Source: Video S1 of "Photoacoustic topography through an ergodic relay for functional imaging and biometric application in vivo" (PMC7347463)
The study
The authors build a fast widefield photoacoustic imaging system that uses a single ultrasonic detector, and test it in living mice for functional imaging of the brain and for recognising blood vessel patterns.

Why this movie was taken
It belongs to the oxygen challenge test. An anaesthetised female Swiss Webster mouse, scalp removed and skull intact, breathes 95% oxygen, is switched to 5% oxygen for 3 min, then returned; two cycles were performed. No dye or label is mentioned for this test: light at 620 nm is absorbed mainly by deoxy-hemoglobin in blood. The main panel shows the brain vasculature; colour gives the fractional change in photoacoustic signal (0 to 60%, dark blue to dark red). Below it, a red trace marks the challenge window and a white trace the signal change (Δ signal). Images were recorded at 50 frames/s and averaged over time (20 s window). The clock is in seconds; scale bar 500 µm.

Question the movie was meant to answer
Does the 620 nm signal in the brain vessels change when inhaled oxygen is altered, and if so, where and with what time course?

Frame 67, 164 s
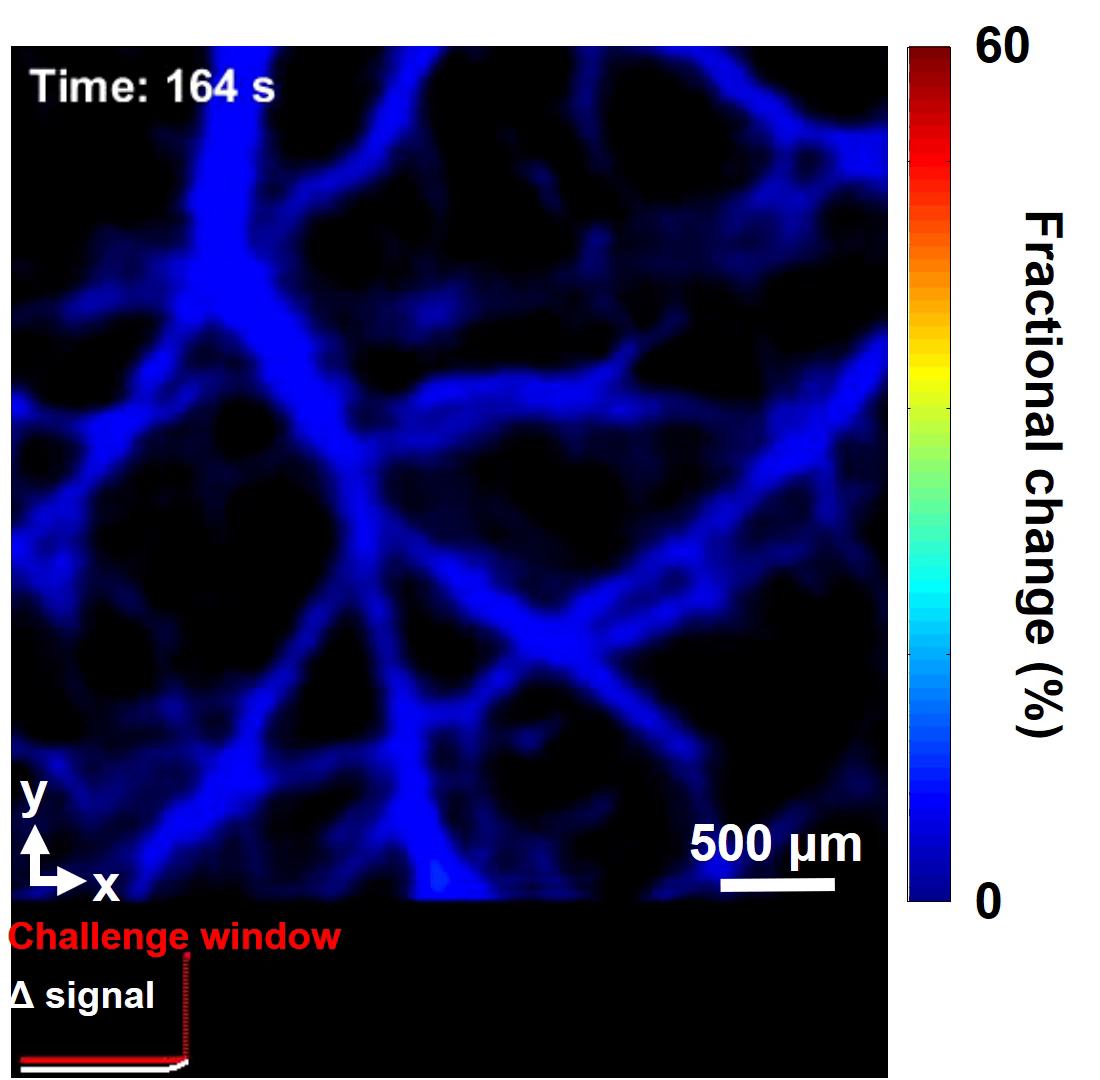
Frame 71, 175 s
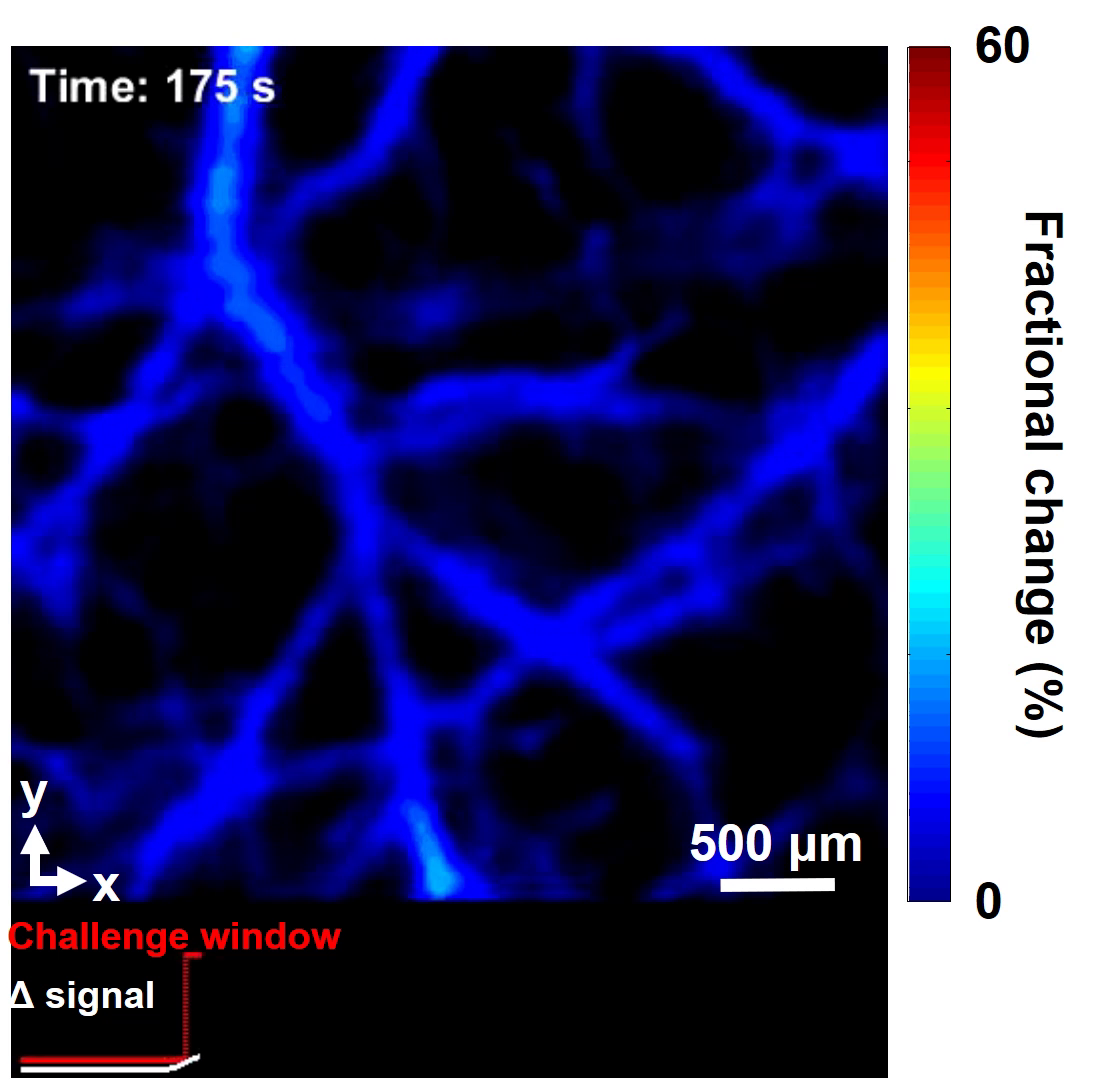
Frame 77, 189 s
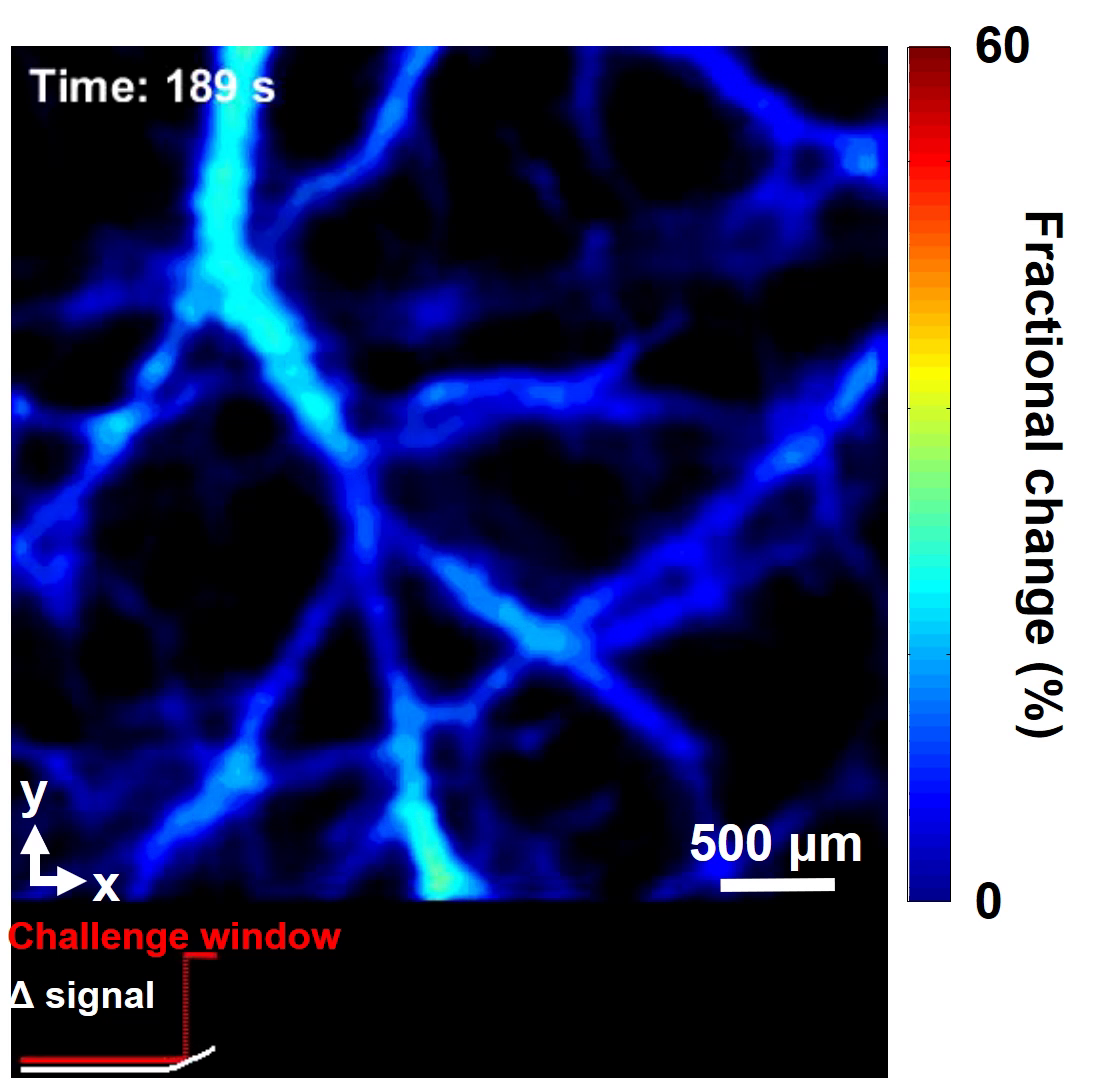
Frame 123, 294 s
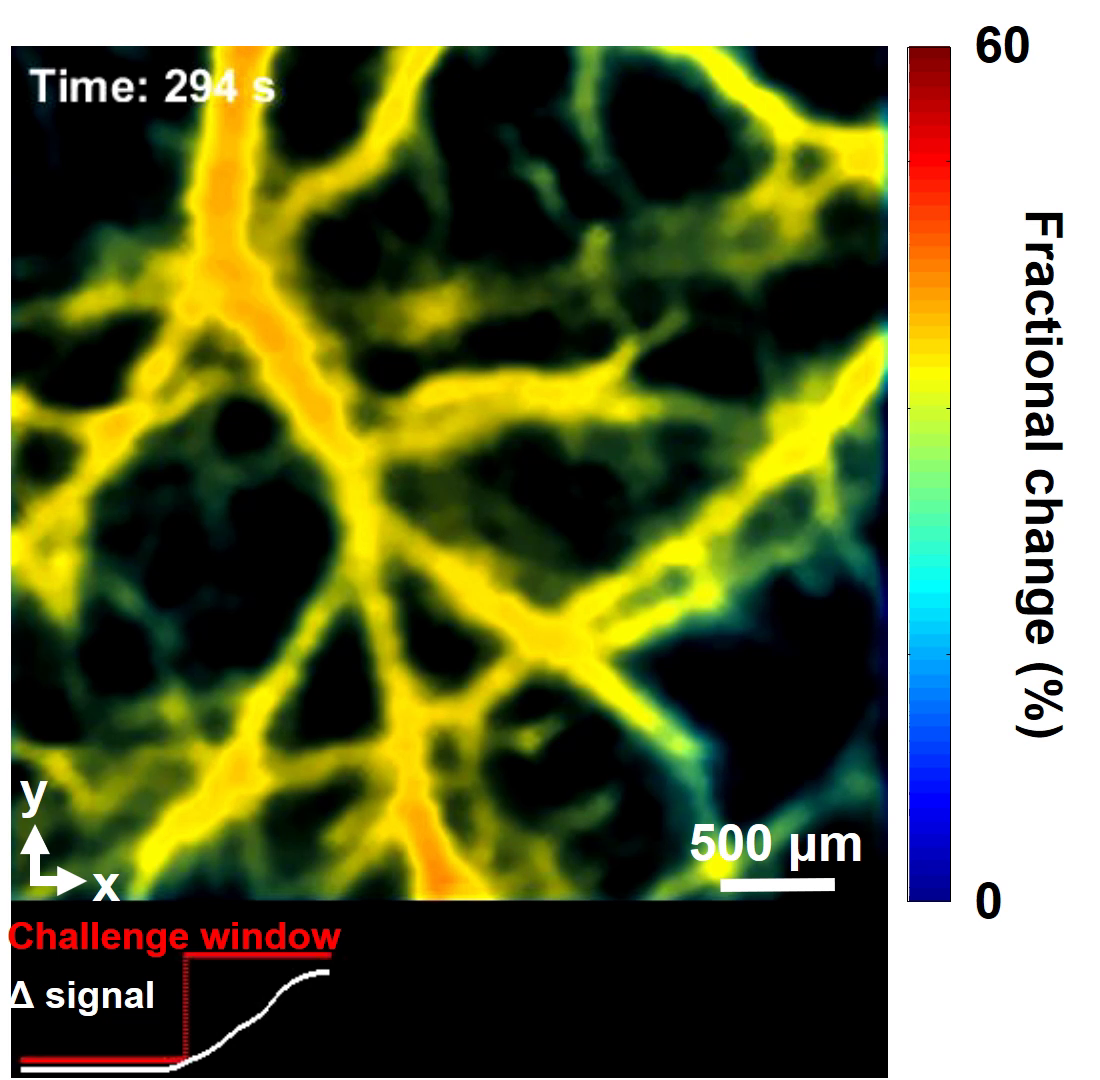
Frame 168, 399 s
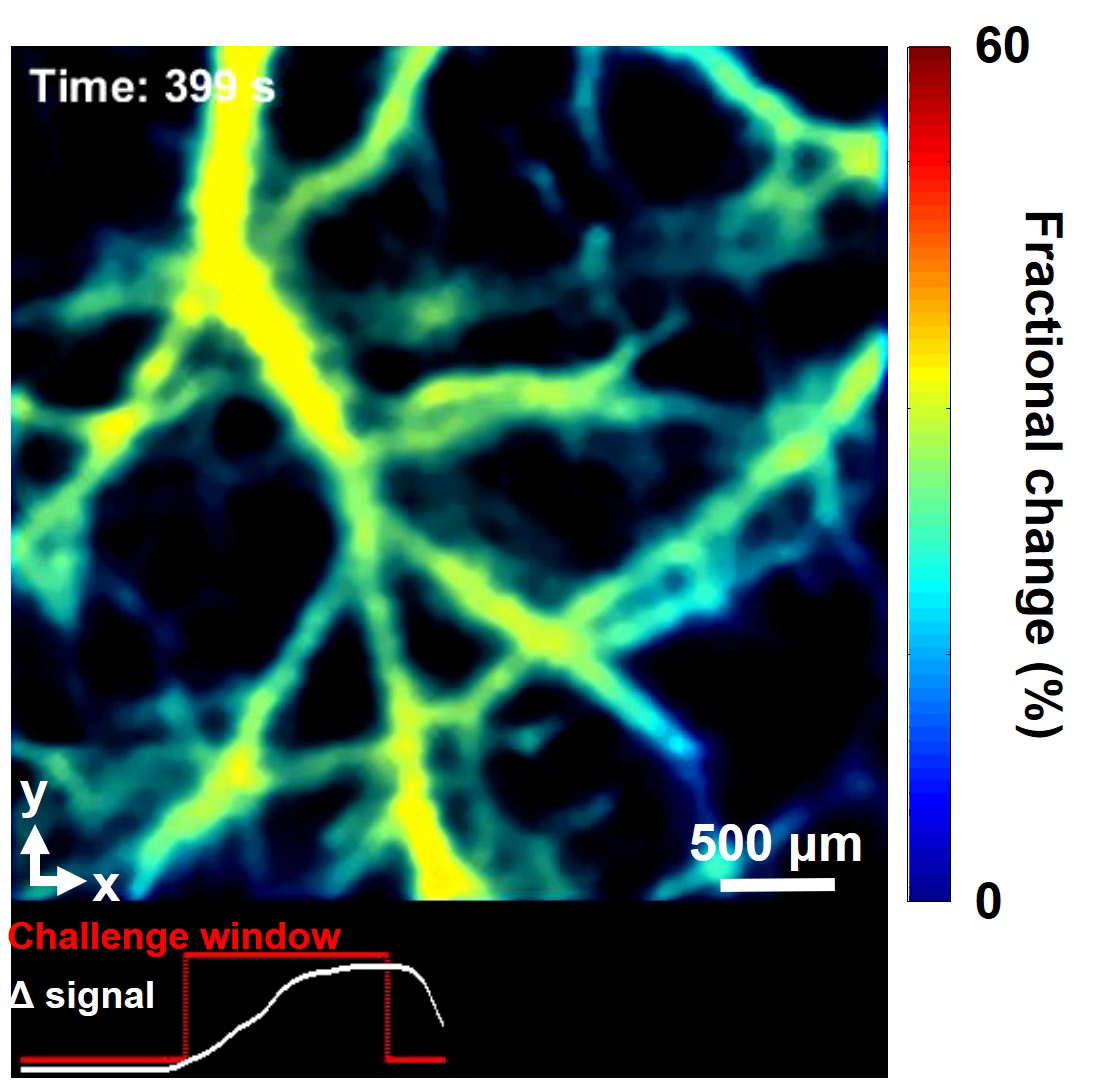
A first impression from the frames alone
One fixed spatial pattern seems to be replayed up and down, so the apparent regional order may not be timing. Seen: 175 s resembles 539 s, 189 s resembles 556 s (and, on the way down, 441 s), 399 s resembles 766 s, and 462 s resembles 822 s, almost vessel by vessel. Whatever lights first also clears last. Inference: one shared blood oxygenation course multiplied by a fixed weight per vessel, then compressed by the scale, would give trunk-first and trunk-last without any vessel leading in time. The 'draining vein leads' reading in the notes would then be unnecessary. Any departure from the fixed pattern would be the real regional physiology.

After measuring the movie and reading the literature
Apparent vessel order reflects signal level, not timing
In this one mouse, the big brain vein looks first to respond to low oxygen and last to recover, but the same picture is replayed up and down in both cycles and tracks vessel brightness, so the movie shows no reproducible lead longer than about one frame.

When this mouse breathes 5% oxygen, the large venous trunk changes colour before its branches, and after oxygen returns it is the last to go blue. It looks as if the draining vein leads. The first reader suspected one fixed picture turned up and down. The picture is indeed nearly fixed: at equal network level, maps from both cycles and both limbs correlate at 0.96-0.996, and the frames are not copies.

The proposed test is trickier than it seemed. Normalised to its own plateau, the trunk is still about 12 s ahead of the right branch on both rises, with the same pixel order in both cycles. By the reader's criterion this would refute the idea. But on the fall the order inverts, with the trunk 13-15 s late. Of 35 spatial blocks clearly off the median on all limbs, 35 mirror and none keeps a fixed lead. A vessel reached first by deoxygenated blood should also be reached first by reoxygenated blood; mirroring means that pixels cross a level at different heights of a common course. The lag reconciling rise and fall is within one frame for 99% of pixels, and the measurement recovered artificial delays of 3-10 s. Leads of 1-3 s are not excluded: southern vessels showed 2-3.5 s in cycle 1 only, and the left border 1-2 s in both.

The reader's formula needs correction. A fixed multiplicative weight explains only 56-59% of differences between pixels on limbs not used for fitting; one offset per pixel passed through one common bent curve explains 94-95%. The high SVD figure hides this failure.

What the fixed number is remains untested, since the raw stack is not available. I infer mostly brightness: at 224 s the vessel axis exceeds its own edge at 481 of 481 points, by a median factor of 1.34, and the authors state that they calculated pixel-by-pixel differences. Against this, the factor shrinks to 1.07 at plateau, smoothing may contribute, and Video S2 does not show bright pixels behaving differently. Larger venous desaturation may add to it.

The colours are also doubtful kinetics. They fall to half 72 and 67 s after oxygen returns; the movie's own white trace needs 45 and 28 s. The paper's statement of slow onset and fast recovery cites its averaged trace; it makes no regional timing claim.

What remains is a 1-2 point shift between cycles, lower in the artery-bearing vessel and higher in the right vein; a venous branch shares the artery's shift. One animal, one movie: a caution for readers, not a discovery.

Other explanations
1. The draining vein truly leads (about 3%). For: trunk about 12 s earlier on 2 of 2 rises. Against: 13-15 s later on 2 of 2 falls; trunk lag against the network 0-0.5 s.
2. The fixed weights are real physiology, veins desaturating more with partial volume in small vessels (about 25% as a substantial contributor). For: the trunk is venous by Fig. 3c; a 3% oxygen study saw a larger venous fall. Against: Fig. 3c shows the north-east vein lowest in sO2 under hypoxia, yet the movie gives it 37.7% change against 40.5% for the trunk (final sO2 is not the same quantity as change, so this is weak); gradient within single vessels. Not decided without raw data.
3. Each vessel has its own rise and fall speed, trunk fast up and slow down (about 5%). It also gives mirroring, but needs matched rates falling on one curve in both cycles. Not separately fitted.
4. A real 1-3 s lead in some vessels (about 10%). Southern trunk, crossing and south-west led the northern trunk by 2-3.5 s in cycle 1, but 0-0.5 s in cycle 2. The left border led by 2 and 1 s in both cycles, with poor fit. This is at the frame interval and below the 20 s averaging.
5. Copied second cycle (under 2%): matched frames differ above duplicate noise.

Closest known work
Nearest by principle, PMC4054794 (opened at passages): larger human BOLD responses begin earlier. Same: amplitude and latency are entangled. Differs: fMRI, neural stimuli, and the authors favour a real neurovascular cause; here the fall-limb mirror argues against latency.
Nearest by experiment, PMC9110749 (opened at passages): photoacoustic microscopy, three 3% oxygen cycles, reproducible, larger fall in veins. Differs: sO2 at two wavelengths; no test of amplitude posing as timing in the passages read.
PMC7347463 (opened, source): same data, averaged trace only.
PMC7393099 (opened at passages): same ergodic-relay method and regularisation, no challenge data.
PMC5231316, PMC8054608 (search results only, not opened): SVD for noise or clutter removal.
Left as new: only a caution about reading vessel order in this one movie; no new biology.

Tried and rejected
Strict shared-course-times-weight model: explains 56-59% only. SVD percentage: uninformative, 99% even though strict scaling fails. Pixel-wise delay model: fails on the falls. Static curve linking colours to the white trace: hysteresis stays (RMS 1.8-2.2 points) even with extra smoothing and shift. Southern lead of 2-3.5 s in cycle 1: not repeated. Left-edge lead of 1-2 s: field border, poor fit, not excluded. Copying of cycle 1: rejected. Video S2 as brightness control: bright and dim pixels lose signal about alike, so it does not support the brightness account, but it is a contact test in another mouse. Axis-to-edge ratio at 189 s (1.83) not relied on, because edges fall below the reliable 7.5%. Failed runs; white trace mis-extracted in a check, redone in a check.

